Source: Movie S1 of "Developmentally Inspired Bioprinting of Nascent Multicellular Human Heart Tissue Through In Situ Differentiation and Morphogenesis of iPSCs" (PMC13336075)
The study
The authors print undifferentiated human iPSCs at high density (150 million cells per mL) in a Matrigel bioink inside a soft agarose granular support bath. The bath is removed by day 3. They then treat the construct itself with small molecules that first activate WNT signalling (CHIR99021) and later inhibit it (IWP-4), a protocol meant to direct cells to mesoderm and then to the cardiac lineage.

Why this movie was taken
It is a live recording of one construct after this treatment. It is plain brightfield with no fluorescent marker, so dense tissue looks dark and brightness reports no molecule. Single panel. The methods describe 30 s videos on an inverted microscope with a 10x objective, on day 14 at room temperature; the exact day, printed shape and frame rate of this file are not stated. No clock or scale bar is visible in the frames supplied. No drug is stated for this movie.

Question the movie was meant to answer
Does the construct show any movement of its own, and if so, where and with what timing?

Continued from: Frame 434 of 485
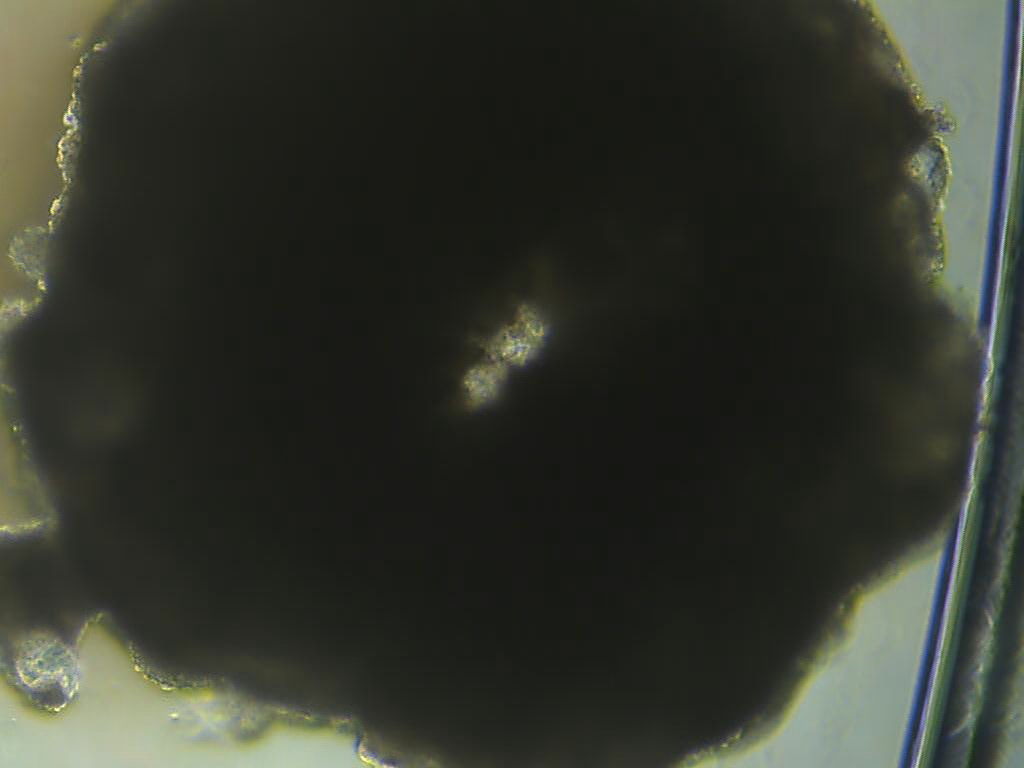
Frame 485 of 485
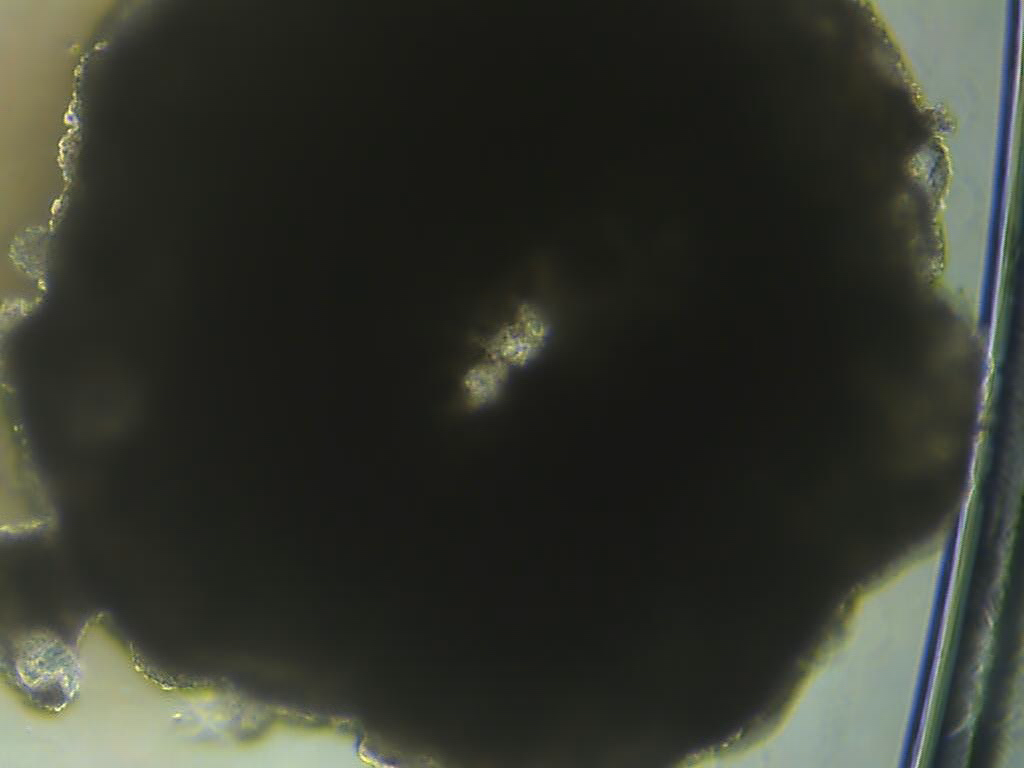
The construct is still beating when the recording ends. It contracts near frames 442, 461 and 477, with a short last interval of 16 frames, about 1 s if the file lasts 30 s. The flanks, the thin-walled pocket and the margin below the wall contact all pull and recoil with these beats.

The second movement trails by about eight frames at 442, fails after 461, and returns about four to five frames after 477, so delay, failure and reset occur again. In the last frame the construct is still returning from that shift, and the gap and stalked bud sit slightly toward the wall for this reason.

The main contraction has occurred 24 times in all without clearly weakening, at about 47 per minute on the assumed duration. That is the behaviour of spontaneously active, well-connected muscle and fits the WNT treatment having made functional cardiomyocytes. The movie alone cannot say what fraction of the mass is muscle, or whether the second movement comes from separately excited cells.

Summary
The construct beats throughout the recording. I count 24 contractions, from frame 6 to frame 477, about 20.5 frames apart on average. If the file lasts 30 s, that is one every 1.3 s, or about 47 per minute; each lasts about 0.26 s at half height. The likely mechanism is self-paced heart muscle: cells depolarise spontaneously, calcium enters, sarcomeres shorten, and calcium removal restores rest length.

Each contraction draws the opposite flanks together by about 0.6% of the construct's width and pulls them toward its upper end. The upper margins move most, the margin below the wall contact about half as far, and the wall not at all. Beat size does not clearly fall.

A second movement carries most of the visible tissue, including the central gap and stalked bud, toward the wall. It first follows each contraction by about six frames, then coincides with some beats, lags others by up to nine frames, and is missing or nearly so after the beats at 105, 277, 379 and 461. Apart from this, the resting tissue settles very slightly toward the wall, by about 0.1% of its width.

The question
Answered for movement and timing. The construct moves by itself: its margins move in different directions beside a fixed wall, with recoil after each pull, which drift or stage shake would not give. A brief jitter near frames 145–150 is probably an outside jolt. The motion involves all visible margins and the blurred tissue within the flanks, nearly in step. Intervals range from 16 to 27 frames, so the rhythm is regular but not strict. Seconds depend on the assumed 30 s duration.

The opaque core cannot be tracked, so the pacemaker's site stays unknown. The beat supports cardiomyocytes, but brightfield does not identify them.

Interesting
The second movement may come from a second muscle region driven through weak coupling. Before three of its four failures the delay reaches about eight or nine frames; it is short at the next beat, as in Wenckebach-type conduction. I am confident of the timing and moderately confident that passive swing is not enough. Two coupled pacemakers remain possible, especially as the shift slightly leads at frames 127 and 153. Voltage or calcium mapping of the whole construct, with pacing at several rates, would separate these.

The beat is fairly fast for room temperature. Other iPSC-derived cardiomyocytes slowed from 78 beats per minute at 36 °C to 29 at 24 °C in one group and stopped near 20 °C (PMC10098744). The construct may still have been warm, or its pacemaking cells may be intrinsically quick. This is a guess; recording temperature and frame times would test it.

The rounded buds may be cysts lined partly by non-cardiac cells, moved passively by muscle. However, in the paper's other movie a fluorescent signal, probably a calcium indicator, flashes repeatedly in both a rounded bud and the tissue rim, so some bud walls may be excitable. Troponin T, connexin 43 and epithelial staining of sections, with calcium imaging of the buds here, would show whether their cells contract or are carried.

